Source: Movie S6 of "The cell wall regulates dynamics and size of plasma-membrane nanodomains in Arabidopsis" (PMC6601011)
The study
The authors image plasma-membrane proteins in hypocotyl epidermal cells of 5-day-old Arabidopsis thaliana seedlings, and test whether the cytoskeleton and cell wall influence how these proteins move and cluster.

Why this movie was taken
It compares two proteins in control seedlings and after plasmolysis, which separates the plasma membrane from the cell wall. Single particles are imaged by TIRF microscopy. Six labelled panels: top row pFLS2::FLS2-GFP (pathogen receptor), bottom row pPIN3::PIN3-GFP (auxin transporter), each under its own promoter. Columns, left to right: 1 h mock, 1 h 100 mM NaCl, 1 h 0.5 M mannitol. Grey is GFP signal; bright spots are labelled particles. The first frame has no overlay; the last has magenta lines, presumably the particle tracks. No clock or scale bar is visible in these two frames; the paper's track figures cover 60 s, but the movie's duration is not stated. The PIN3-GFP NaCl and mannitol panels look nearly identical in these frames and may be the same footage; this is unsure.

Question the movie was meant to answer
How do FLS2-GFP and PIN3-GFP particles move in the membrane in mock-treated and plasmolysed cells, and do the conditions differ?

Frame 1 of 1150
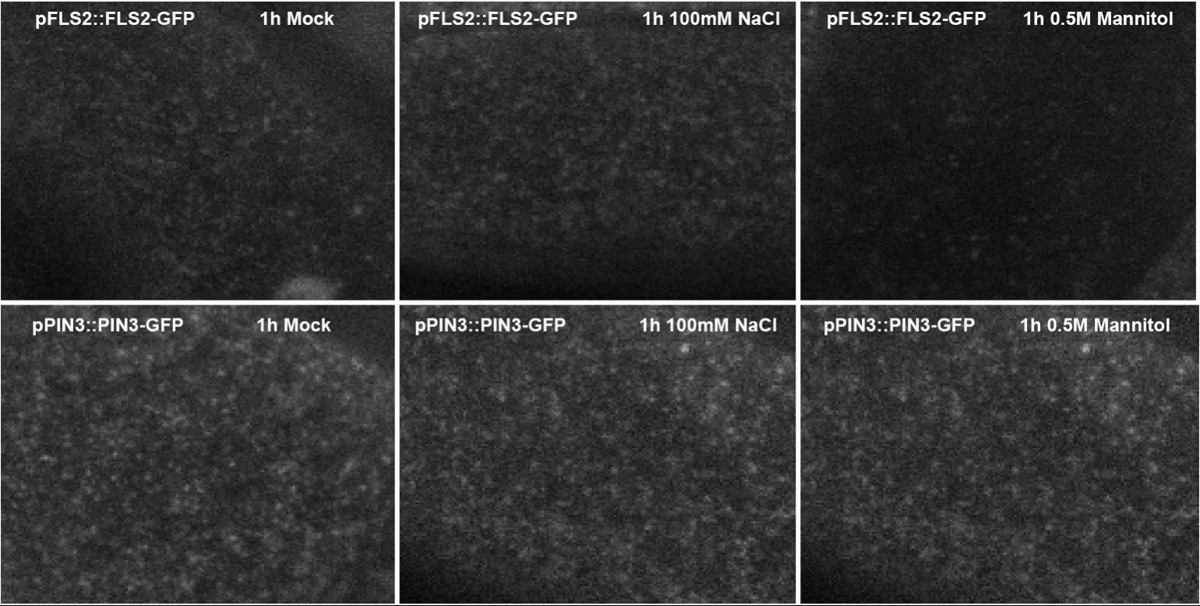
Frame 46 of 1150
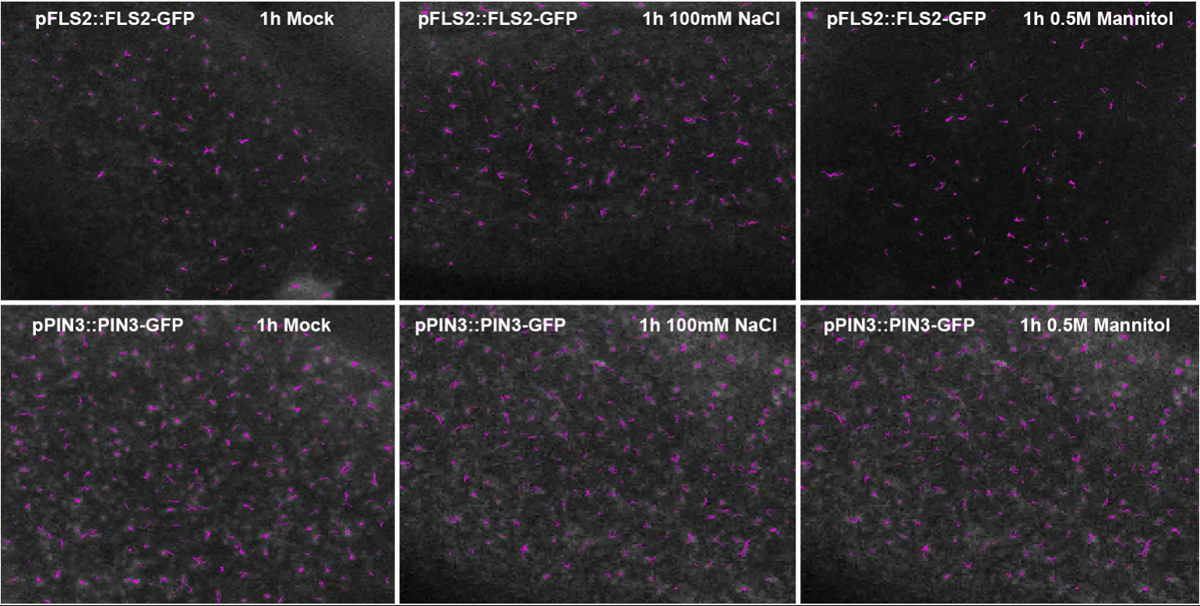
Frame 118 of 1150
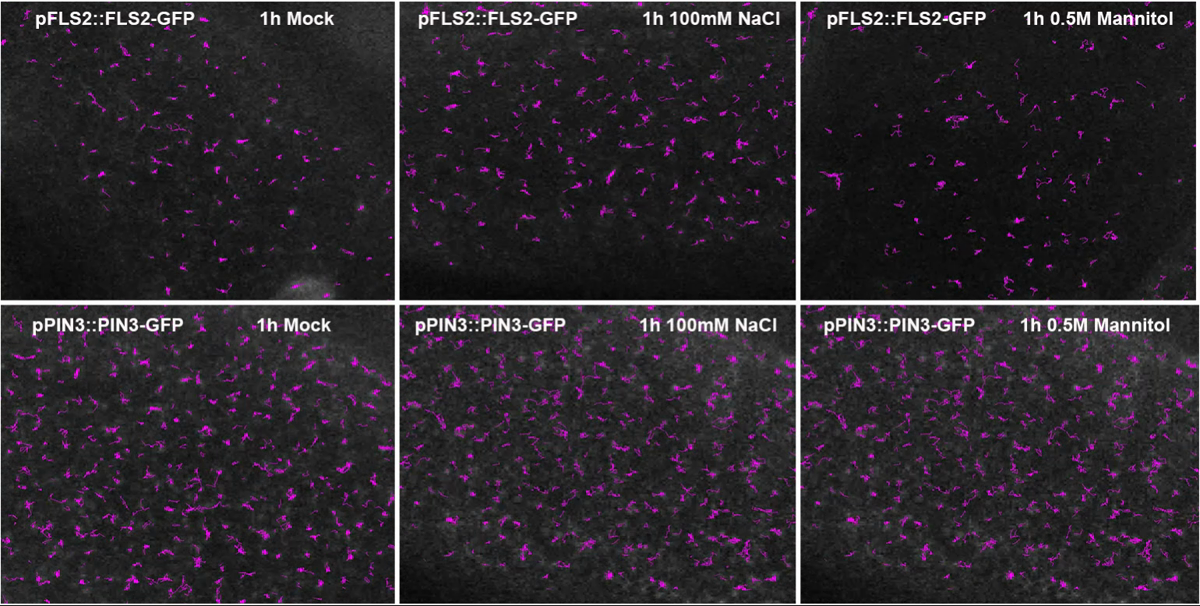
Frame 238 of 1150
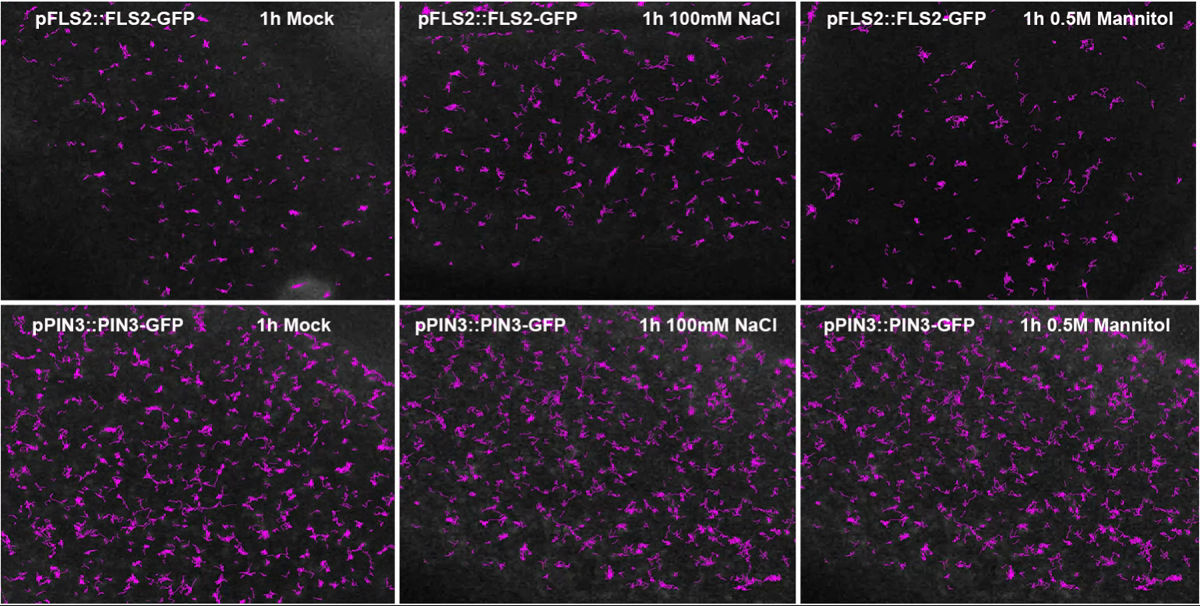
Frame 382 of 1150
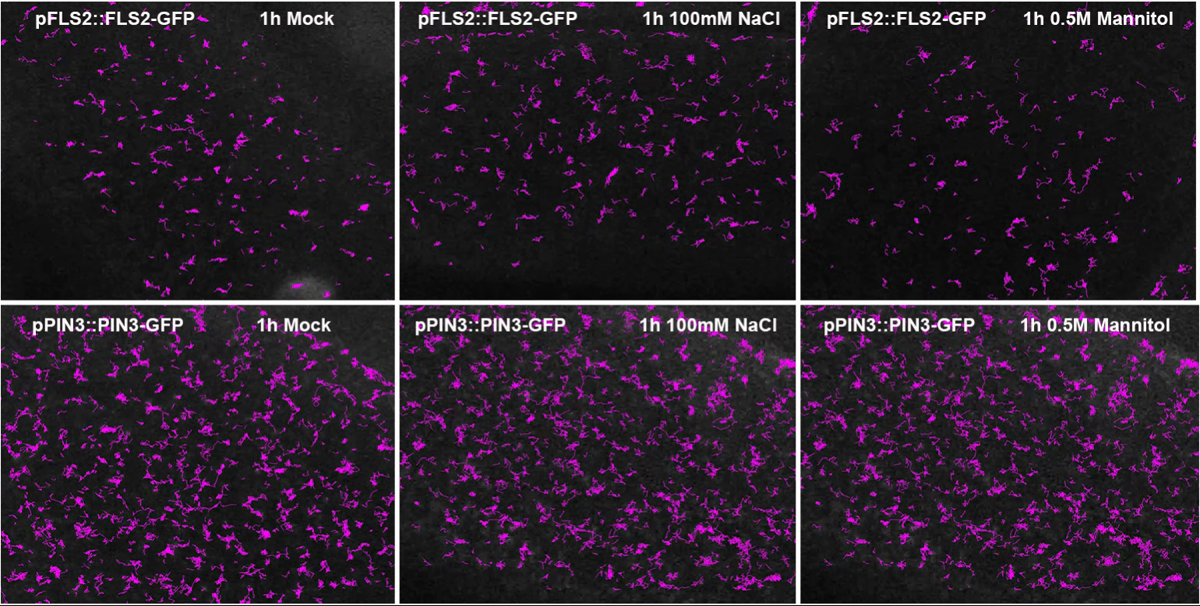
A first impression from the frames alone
Two differently labelled PIN3 treatments appear to show the same cell recording. Seen: the two panels share the same bright patch near one margin, the same cell edge and the same track pattern as it develops through the movie. Independent cells cannot agree particle for particle. Inference: one recording was placed twice when the figure was assembled, so one PIN3 treatment is not shown. This does not imply that the paper's measurements used the wrong data.

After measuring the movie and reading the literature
One recording appears under two treatment labels
In Movie S6 the salt and mannitol panels for the auxin transporter PIN3 are the same recording, and the paper's own still images indicate that it is the salt recording, so the movie does not show the mannitol treatment for this protein.

Movie S6 should show how PIN3-GFP particles move in the plasma membrane after plasmolysis with salt or with mannitol. For PIN3 it cannot, because the two panels are one recording. What could not be tested comes first: without acquisition files or raw tracks, neither the cause nor the published measurements can be checked.

The pixels settle the copy itself. The panels align with no shift or scaling, and fine texture agrees at r = 0.997 in frame 1. Away from the tracks, the same frames agree in 22 of 22 sampled times (median r 0.97) and frames six apart in 0 of 22; unrelated panels agree in 0 of 22. Texture that is largely lost within one decoded frame, yet agrees at zero lag, cannot come from two cells or from one cell imaged twice. Of 465 panel pairs in six movies this one is the most alike. Track outlines overlap only up to 0.70, less than a perfect copy; resampling of thin lines is the likely reason.

Which treatment is shown rests on one still each. In Fig. S5K the salt still matches this recording (0.64; unrelated panels and mirrored controls at most 0.37). The mannitol still does not (0.33, chance). Its best hit, the EGCG panel in S5, is marginal (0.42 against a control maximum of 0.40) and does not look the same. So the salt recording most likely fills both slots. That a separate mannitol recording was measured is inferred from different track counts (2055 and 2078) and plotted values.

Two of the five other movies have a fault of this kind. In S5 the PIN3 'DCB' panel is the mock recording of S1, S2 and S6; in S4 the LTI6b 'mannitol' panel is the mock recording of S1, S2 and S3. Both are frame-locked in 22 of 22 frames. The Fig. 5D DCB still matches the S5 panel called 'mock' (0.71), and the Fig. S5A mannitol still matches the S4 panel called 'mock' (0.62), so these two look like exchanged labels.

The passages and figures I read do not mention this, and searches of open PMC titles found no correction. Sharing a mock recording under the same label is ordinary.

This is an assembly artefact without new biology. The PIN3 salt and mannitol panels of S6 should not be compared, and the S4 and S5 (PIN3) panels should not be re-analysed by their labels. It gives no ground for saying that the reported diffusion values or the conclusion about the cell wall are wrong.

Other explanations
(1) Two look-alike cells: excluded (<0.001) by shared texture lost within one decoded frame. (2) One cell imaged after each treatment: excluded by the same frame-locking (<0.001). (3) The recording is truly mannitol and the NaCl slot is wrong: about 0.06; against it, 1 of 1 NaCl still matches and 0 of 1 mannitol still does, but it survives if Fig. S5K labels are exchanged. (4) The duplication reaches the plotted data: about 0.05-0.1; against it, different counts, curves and bars; not excludable without raw tracks. (5) A decoding artefact here: excluded, the labels differ over the same footage and the other panels differ.

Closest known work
PMC6601011 (source; passages, Figs 2-5, Fig. S5 and Table S1 opened) is the nearest and the only paper I opened: it presents the two treatments as separate, with separate stills, and does not report the duplicate. What is left as new is only the unreported fault in the movie files. PMC9127874 (AtFlot1/AtHIR1 single particle tracking; seen in search only, not opened) shares the method, not the footage. No correction appeared in three searches; these cover open PMC titles and abstracts, so a journal-site notice could be missed.

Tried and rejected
A check returned no output and was rerun more lightly. Time-shifted or rescaled copy: rejected, identity transform and zero lag. Fig. S5K mannitol as another region of the same recording: a loose-scale search put this panel first at 0.49 but at a scale of 0.16 instead of 0.205; at the right scale it is 0.31-0.33, the chance level. Fig. S5K mannitol as the S5 EGCG recording: 0.39-0.42, marginally above mirrored controls, rejected by eye. In the S5 DCB/S6 mock test 1 of 22 lagged frames also exceeded r = 0.5 (max 0.589), as expected if slow particles persist; zero lag is still 22 of 22. The end of Movie S2 is white and was not used. Same-label reuse of mock recordings is not counted as a fault. Cluster positions were read by eye, so still-matching scores are approximate.

